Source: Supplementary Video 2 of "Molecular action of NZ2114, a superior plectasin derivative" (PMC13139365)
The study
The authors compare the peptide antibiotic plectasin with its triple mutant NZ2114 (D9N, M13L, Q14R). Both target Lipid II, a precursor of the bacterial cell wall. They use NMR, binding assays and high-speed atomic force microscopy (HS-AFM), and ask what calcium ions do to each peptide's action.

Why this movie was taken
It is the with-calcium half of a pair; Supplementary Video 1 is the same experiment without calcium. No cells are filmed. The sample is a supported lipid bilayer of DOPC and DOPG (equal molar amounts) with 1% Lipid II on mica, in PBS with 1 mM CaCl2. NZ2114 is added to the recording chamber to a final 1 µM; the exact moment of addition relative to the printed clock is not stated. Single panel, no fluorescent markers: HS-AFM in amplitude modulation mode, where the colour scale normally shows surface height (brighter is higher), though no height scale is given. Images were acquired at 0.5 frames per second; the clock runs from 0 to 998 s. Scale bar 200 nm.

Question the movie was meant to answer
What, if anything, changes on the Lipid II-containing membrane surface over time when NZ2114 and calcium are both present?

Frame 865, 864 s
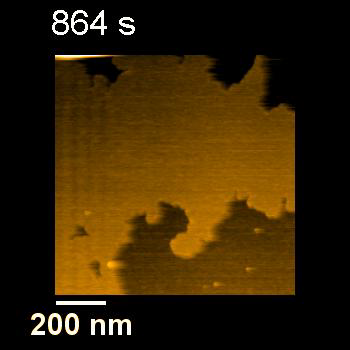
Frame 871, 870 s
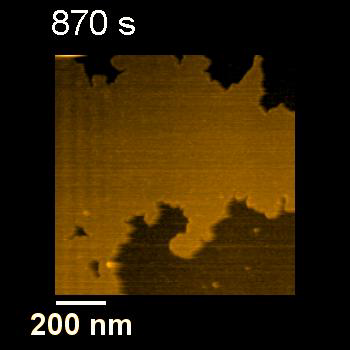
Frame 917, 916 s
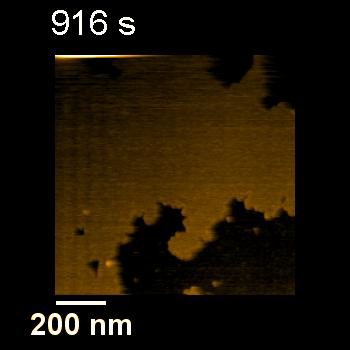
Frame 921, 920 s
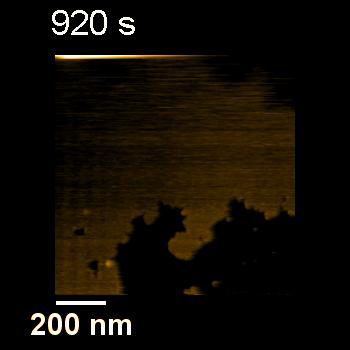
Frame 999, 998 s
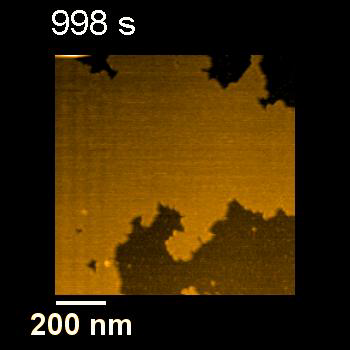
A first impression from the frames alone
The edge roughens in sequence, reaching the tongue tip last. The frames suggest a time order. At 798 s the retreated margins are rounded. By 826 s the outer margins are spiky, but the bay wall beside the tongue is still a smooth arc, and it remains so at 856-864 s. That wall is toothed by 870-884 s. The tongue tip stays round to about 960 s and is scalloped by 998 s, with little change in size. Tip sharpness alone does not explain this: 826 s is crisp yet the wall is smooth, while 884 s is softer yet the wall is toothed. Line tension normally rounds a fluid bilayer edge. My inference is that contraction happened while the edge was still fluid, and that a slower solidification, crosslinking or ordering step then moved along the sheet, leaving the tongue as the last fluid pocket. The notes report late tongue roughening but not this order.

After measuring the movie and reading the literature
Antibiotic-coated membrane regrows while its edge turns jagged
In one movie, a lipid patch covered by an antibiotic carpet first pulls back and then slowly spreads out again at 10 of 11 measured places, and while it spreads the edge turns clearly more jagged at only 3 of 6 measured stretches, so regrowth accompanies the jaggedness but is not shown to cause it.

Tests that could not be run come first. There is no freshly scanned area, no second movie of this event, no fluidity measurement and no height scale. The cause of the jagged edge is therefore untested, and two of the sharpest jumps straddle moments when the microscope lost tracking.

The carpet of NZ2114 and calcium covers the patch by about 796 s and the margins pull back, leaving a bay and a rounded tongue. The first reader saw the edge turn jagged in order, tongue tip last, and proposed hardening that travels along the sheet.

The roughening is real in part. At the bay wall it more than triples between 811-869 and 891-917 s while the image becomes less sharp, and blurring reduces the measure rather than raising it. Through the uninterrupted interval 871-919 s, roughness rises at 3 of 6 stretches: wall, tongue flank and bay roof. It does not rise significantly at the tongue underside or either outer margin. The underside does become rougher later, across a tracking failure. The order is not clean: the tongue flank and roof drift upward before the wall, although the flank's early values overlap noise.

The main addition is that the edge is moving. Early on the margins retreat while the tongue extends. In the same uninterrupted interval the sheet gains area at 10 of 11 sites. By the end 9 of 11 show gains at all three thresholds, and shifting the drift correction leaves 7 of 9 edge sites with substantial gains. A picture in which a finished outline hardens in sequence does not fit this.

I first concluded that uneven regrowth makes the teeth. That fits the wall, where neighbouring places advance by very different amounts and growth and roughness rise together. It does not generalise. The right margin gains most with no extra roughness, and the roof roughens earlier while losing ground. An edge that has lost its ability to round off, with or without growth, remains possible, as does disturbance by repeated scanning.

The bare floor also fills with specks and then looks uniform by about 859 s, with lower step contrast. A link to regrowth is only a coincidence in time.

The source paper's figures of this movie end at 795 s and its text does not discuss the edge; Supplementary Fig. 7D shows irregular voids in other samples. The nearest paper opened describes plectasin carpets growing inward from the edge, not what the margin does afterwards. This is a modest single-patch lead.

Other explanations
1. Edge stiffening without growth as the main cause (the part of the first reader's idea that survives), about 20%. For: roof roughens before regrowth and teeth persist. Against: the edge is not static at 10 of 11 sites. The stronger version, a hardening step travelling along the sheet with the tongue as the last fluid pocket, about 7%: the tongue flank drifts rougher before the wall, and an upper-left lobe looks rounded at 927 s (by eye). Fluidity was not measured.
2. Scan disturbance or recovery after tracking failures, about 20%. For: two jumps and about a third of the wall's gain span failures. Against: steady change in 871-919. No freshly imaged area exists, so the deciding test cannot be run.
3. Tip broadening or altered tip shape, about 5%. For: it dilates a sheet and closes holes. Against: dot areas are 14-16 px early and 12-19 late on the sheet, 13-14 and 9-12 on the floor (single small dots); advance differs between neighbouring rows.
4. Noise, threshold, drift or focus alone, about 3%: checks.

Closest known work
Nearest: PMC11222147 (opened; passages plus one 12,000-character section). Plectasin with Lipid II starts at the membrane edge and grows inward as a sheet about 2 nm thick, a dense carpet with calcium, and changes membrane dynamics. Same system and carpet. Left as new: what the patch margin does after coverage, namely retreat, then slow regrowth with local roughening; the parts read do not describe it.
PMC12735085 (opened at passages): Pep-1 erodes bilayer patch edges and forms rims and irregular structures. Same: peptide-altered edges. Differs: erosion, other peptide, no Lipid II.
PMC12123461 (opened at passages): HS-AFM of peptide-array desorption; no match.
PMC9365693 (teixobactin), PMC7725780 (daptomycin HS-AFM), PMC9097520 (patch-edge stability): listings only, not opened.

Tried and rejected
2x binning erased the teeth and was unjustified. Roughness map aligned on the neck failed because the landmark jumped about 8 px at frame 877. The left margin is blurred (sharpness 0.20-0.35) and includes a bright particle, so weak for ordering. My earlier mask comparison had mixed results at the tongue (130 gained, 126 lost) and left margin (160/107), and losses in single intervals (tongue 63/114 and left margin 97/158 over 873-901; top-right 10/92 over 857-873). Its lower rows had a row-levelling failure. Re-measurement with local levels above that zone gives gains at both, but single intervals stay noisy. The second hole first enlarges (about 150 to 174-194 px at 875-883 s) and then shrinks to 92. Top-left notch closure is confounded by a bright streak. My first reading, that regrowth generally makes the teeth, was narrowed after checks.

